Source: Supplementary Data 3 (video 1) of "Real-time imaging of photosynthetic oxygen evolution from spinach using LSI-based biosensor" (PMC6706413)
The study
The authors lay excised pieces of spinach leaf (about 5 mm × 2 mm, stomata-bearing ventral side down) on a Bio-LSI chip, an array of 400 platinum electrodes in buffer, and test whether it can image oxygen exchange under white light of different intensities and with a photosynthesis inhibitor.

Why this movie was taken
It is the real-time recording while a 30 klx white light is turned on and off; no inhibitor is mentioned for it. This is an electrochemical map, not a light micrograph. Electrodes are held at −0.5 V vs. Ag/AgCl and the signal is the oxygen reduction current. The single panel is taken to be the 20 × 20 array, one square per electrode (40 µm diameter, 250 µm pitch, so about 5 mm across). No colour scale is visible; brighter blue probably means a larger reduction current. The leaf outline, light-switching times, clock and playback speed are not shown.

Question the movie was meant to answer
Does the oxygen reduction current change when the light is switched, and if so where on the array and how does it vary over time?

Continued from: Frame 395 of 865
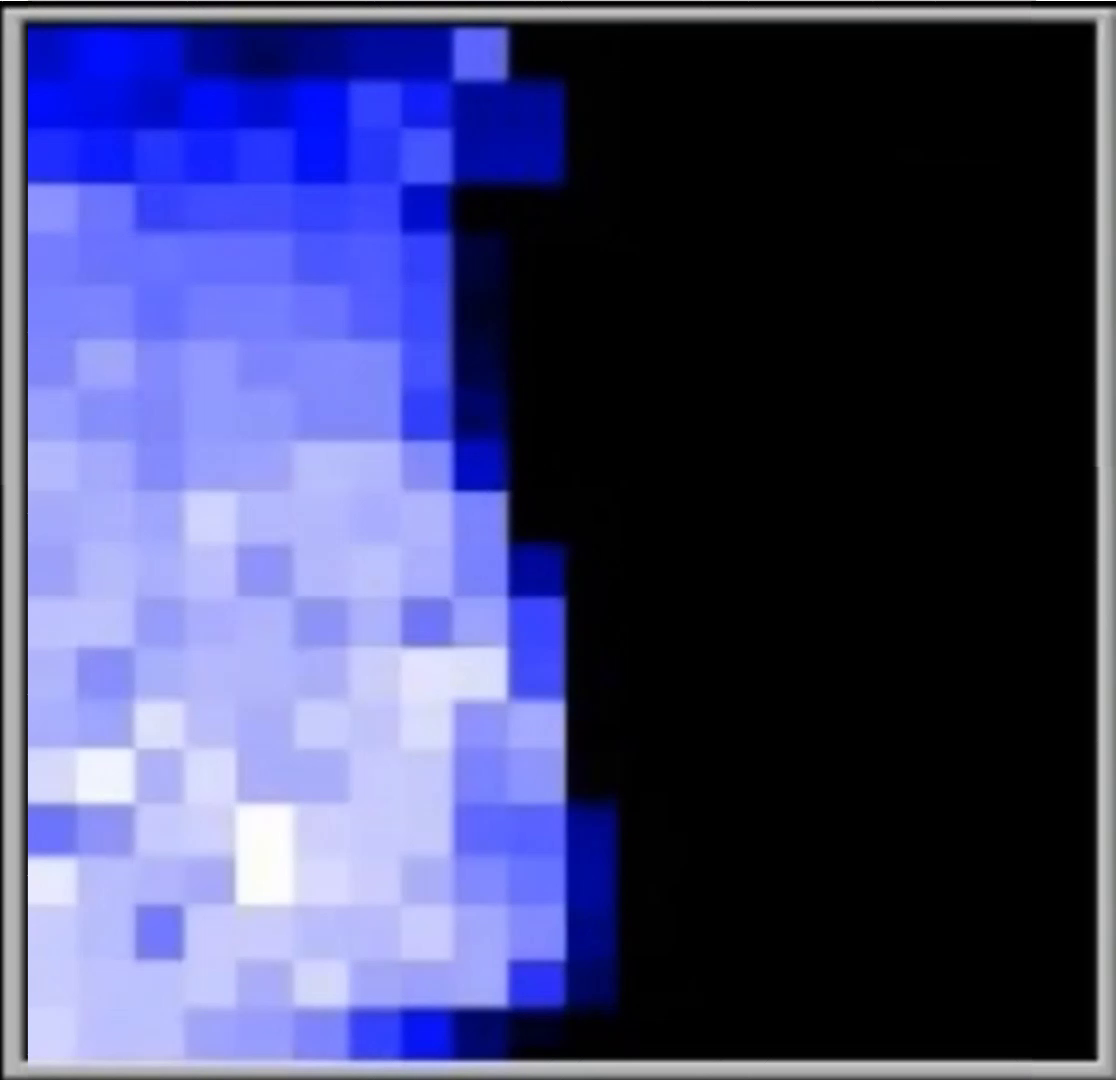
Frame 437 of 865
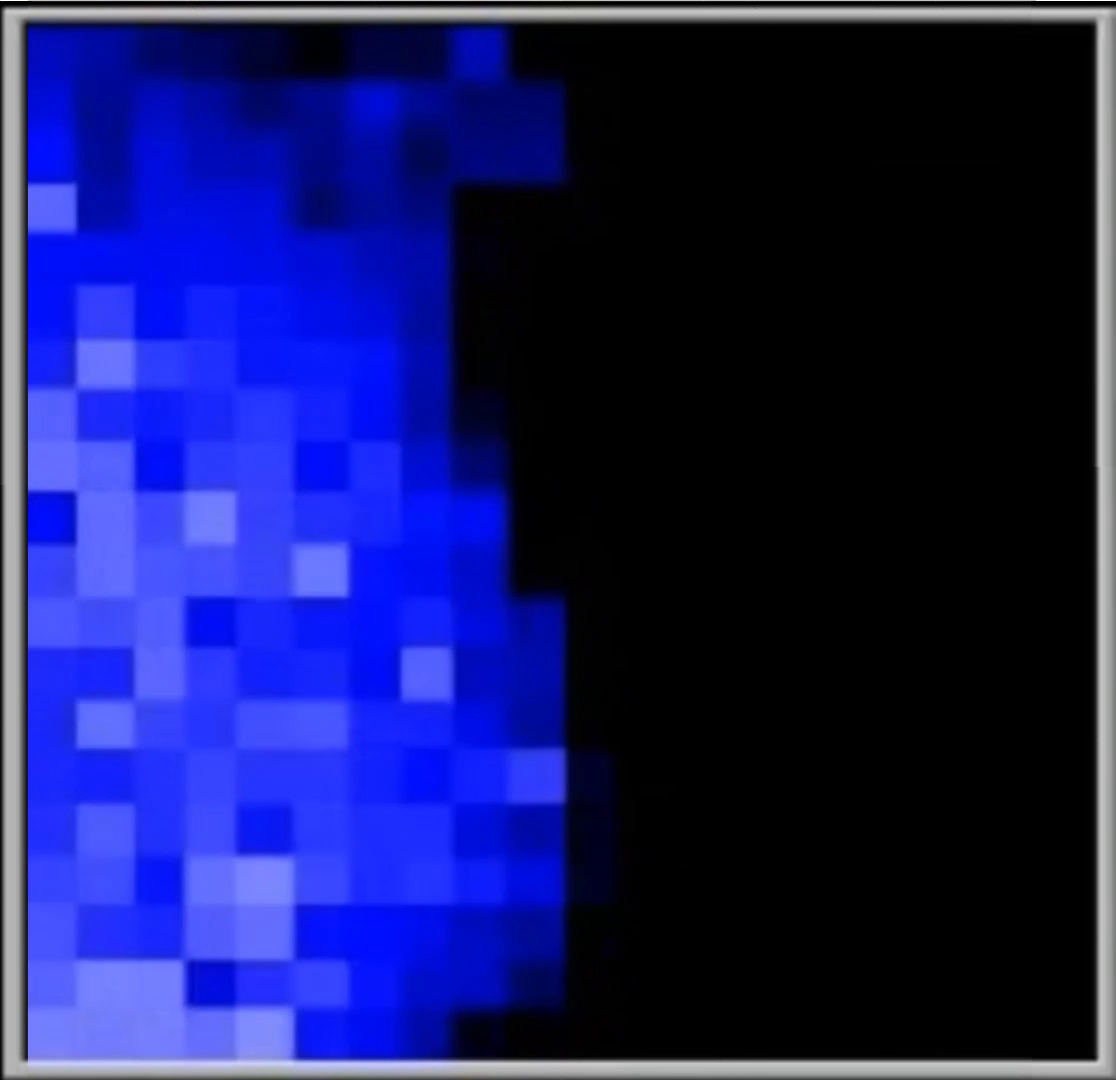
Photosynthetic oxygen release has probably stopped because the light went off, and the oxygen trapped under the leaf is now draining. The interior first held its plateau, then reduction current slipped and fell steeply along the whole piece. Without light, water splitting at photosystem II stops almost at once, while mitochondria and the electrodes keep consuming oxygen and diffusion carries the excess away. A fall shared by both halves supports my last note's view that photosynthesis was still running then, and that the far end's earlier weakening was local. Sudden lifting of the leaf could also release oxygen, but the leaf's footprint has hardly moved.

The far end, which held least, has patches near zero, and tissue along the bare-array border is weak. Higher current persists in the interior, toward the side opposite the bare array and near the early-responding end, as expected if trapped oxygen is lost fastest at open edges. The bare array shows no outward wave, so escaping oxygen is diluted or consumed. Remaining current reflects leftover oxygen, not necessarily continued release.

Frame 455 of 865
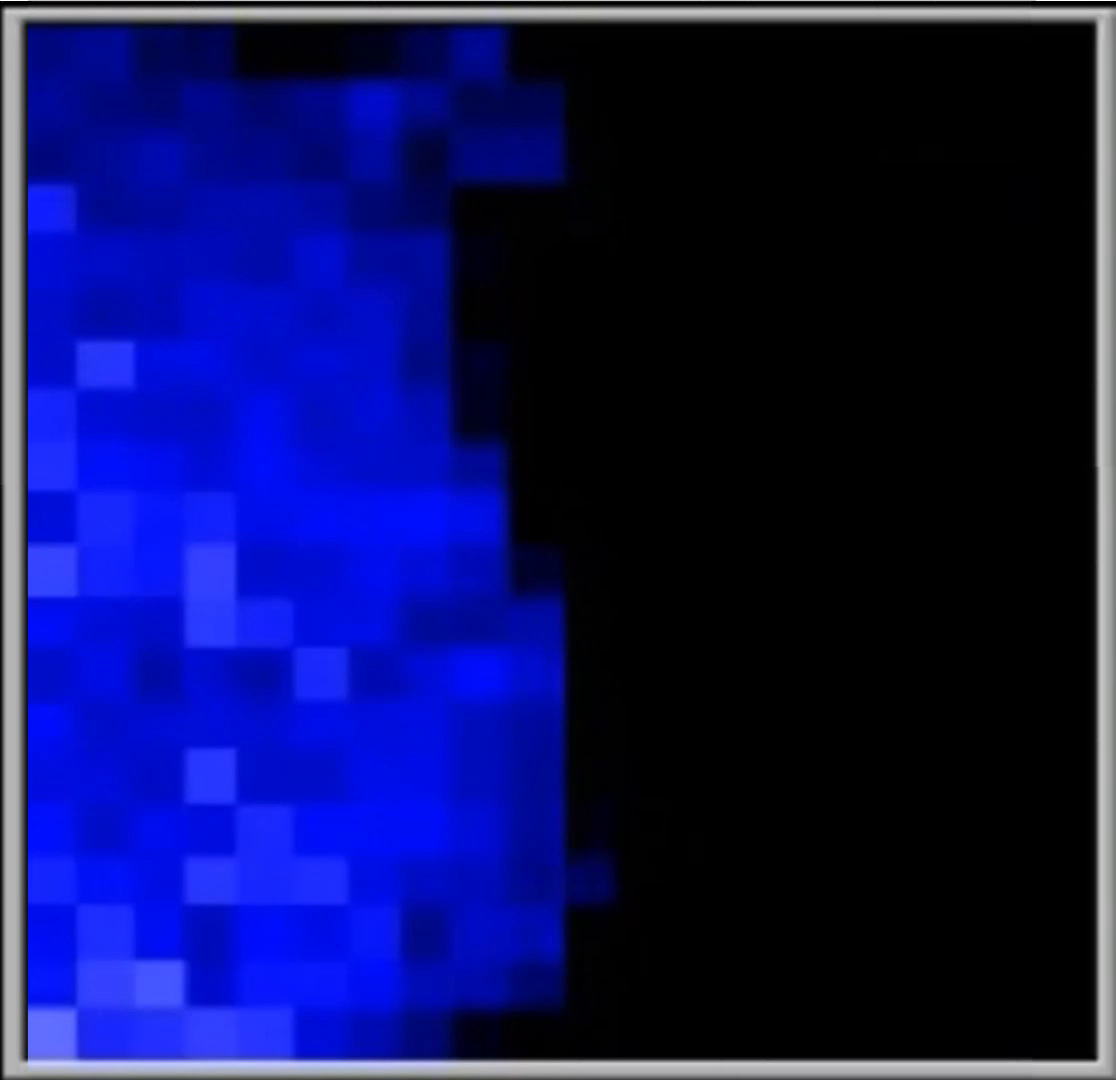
The oxygen trapped under the leaf piece is still draining, as expected if the light is off and nothing is replacing what mitochondria, electrodes and diffusion remove. Reduction current fell gradually along the whole piece, with the largest visible losses in the interior of the stronger half and near the cut end, while the bare-array border changed little. The domed profile has therefore flattened. Diffusion and electrode consumption both remove more oxygen where more is present, which fits this pattern. Mitochondrial respiration, normally nearly independent of oxygen at these levels, would lower all regions more evenly and probably adds to the fall, though the unknown display scale limits this comparison.

The slow, shared decline within an unchanged footprint makes sudden lifting of the leaf less likely. The early-responding corner still holds the most oxygen and the far end the least. Low readings recur across the formerly weak interior area, but they flicker and partly follow electrode rows, so they need not mark different tissue.

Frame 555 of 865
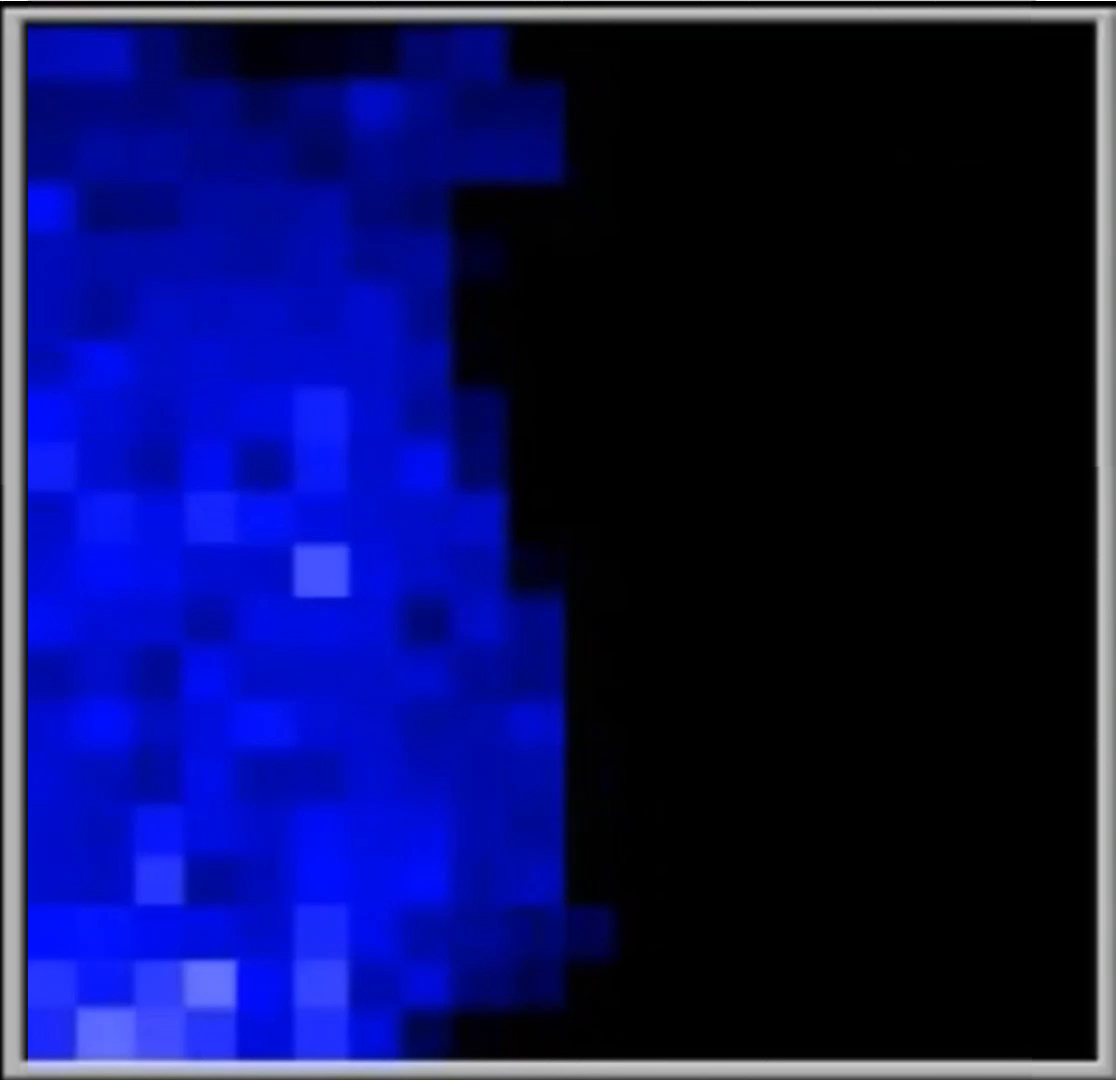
The oxygen held under the leaf piece has nearly stopped falling, so the steep loss has given way to a long, almost flat tail. Reduction current is only slightly lower in the interior of the stronger half than at the start of the interval, and the far end and bare-array border barely change. The early-responding corner still holds the most, and the bare array stays near zero.

The approach was not smooth. Near frames 475 and 489 current stepped up across much of the piece from one reading to the next, then sagged again. Photosynthesis starting afresh should build up gradually, as the first rise did, and dissolved oxygen cannot refill the layer that fast, so a jump in the recording or readout is more likely than a burst of release.

A slow tail is plausible in darkness: oxygen beneath the centre must diffuse about a millimetre to an edge, normally several minutes in still water, and mesophyll air spaces, if not flooded, could feed stored oxygen back. Yet current remains well above the first readings, at roughly half its plateau if the display scale is even, although a respiring leaf should eventually pull it lower. Dimmer light, some continuing photosynthesis, electrode drift or too little real time could all hold this level. A further fall toward the starting pattern would favour darkness.

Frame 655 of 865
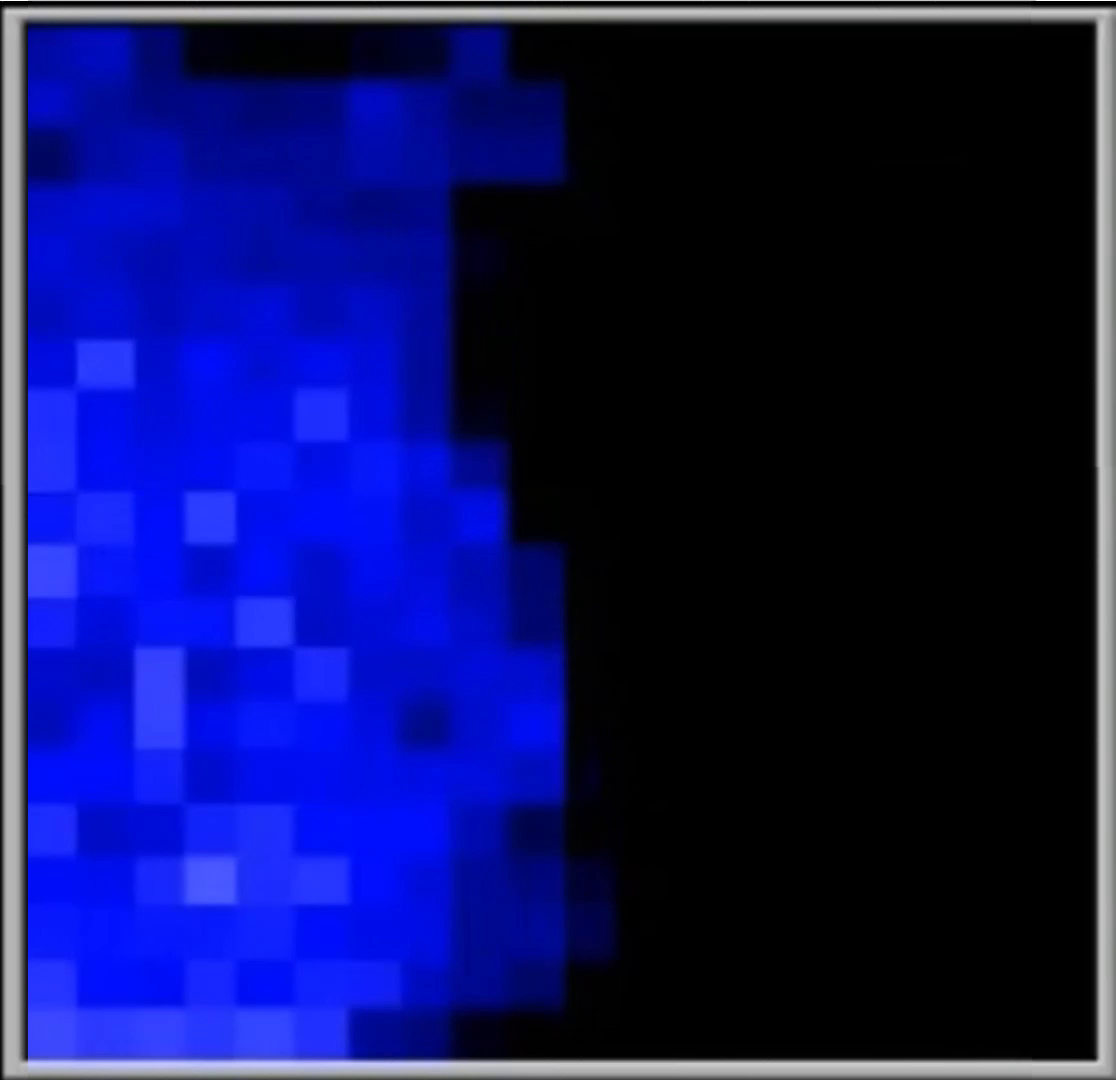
The oxygen under the leaf piece shows no new trend: for most of this interval reduction current flickers around a steady level, well above the first readings, with the early-responding corner highest and the far end and border low. The two brighter spells do not show water splitting speeding up. The one beginning near frame 559 repeats, electrode for electrode, the readings of frames 475 to 487, and the closing readings at 653 and 655 repeat frames 449 and 451, from the earlier drain. A living leaf and a noisy array would not reproduce every electrode's flicker, so the movie is showing earlier readings again.

This limits what the steady level can say about respiration. If stretches are replayed, frame number no longer measures time since the fall, and mitochondria may have had less time to draw down the trapped oxygen than the movie suggests. The missing return toward the starting pattern is therefore weak evidence against darkness. Weaker light or residual photosynthesis balancing the losses remains possible, as does slow release of oxygen stored in the leaf's air spaces. General electrode drift fits poorly, because the bare array stays near zero, though drift confined to the covered electrodes cannot be excluded.

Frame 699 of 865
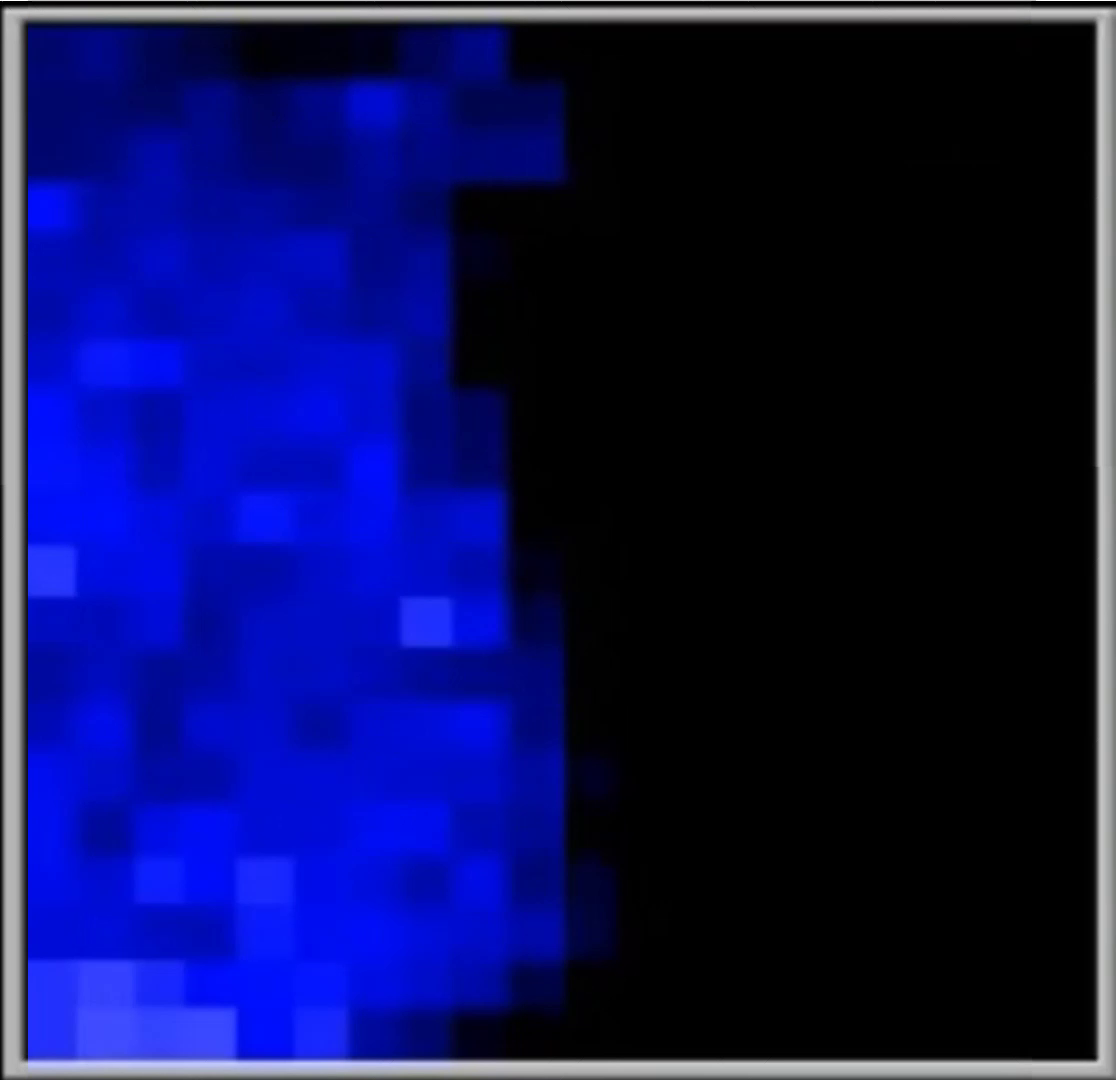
Oxygen under the leaf piece shows no dependable change of its own here. The interval opens with readings already seen during the earlier drain: frames 657 and 659 repeat 453 and 455 electrode for electrode. Near frame 667 current then steps up along the whole piece within one reading and sags back over roughly the next fifteen to twenty frames. That shape, a sudden reset followed by a slow decline, resembles the later part of the first fall, so it is probably another jump in playback, although no exact repeat could be shown for it.

A real second pulse of photosynthesis should rise gradually, as the first did, and reach the interior after the margin; an instant rise from end to end fits neither. The decline should therefore not be read as the light dimming, nor as a damped oscillation in photosynthesis. By the end, current has returned to the same level as before the jumps, well above the first readings, and the early-responding corner still holds the most oxygen, probably where it is best retained. Either the trapped oxygen has not fully drained or some release continues.

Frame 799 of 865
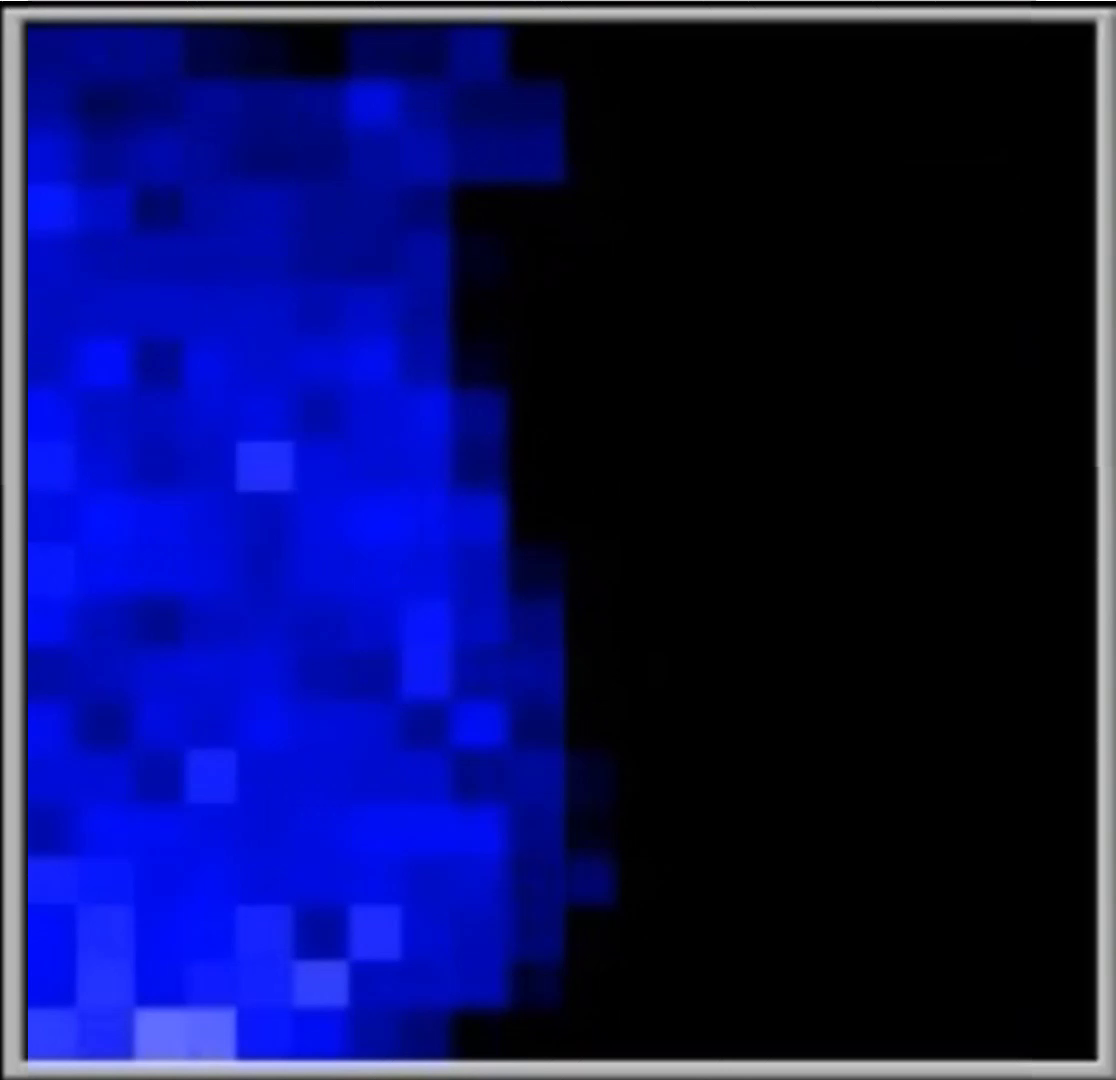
The buffer under the leaf piece reads as if near a balance, with oxygen supplied about as fast as mitochondria, diffusion and the electrodes remove it. Reduction current flickers across the stronger half without a sustained trend, the far end stays weak, and the early-responding corner remains highest. Part of this stretch is again not new: frames 713 to 725 repeat 639 to 651 electrode for electrode. The steadiness is therefore partly the same readings shown twice, and it gives no evidence of another light switch.

The level still sits well above the first readings, at about half the earlier plateau if the display scale is even. Continued respiration in full darkness should eventually erase this excess, but with repeated stretches the time allowed for draining is unknown. Incomplete draining, oxygen stored in the leaf's air spaces, weaker light, residual photosynthesis or a lasting shift in the covered electrodes' response could each account for it. Bright and dark electrodes keep changing places within the tissue's footprint, which fits readout noise better than local changes in stomata or mesophyll.

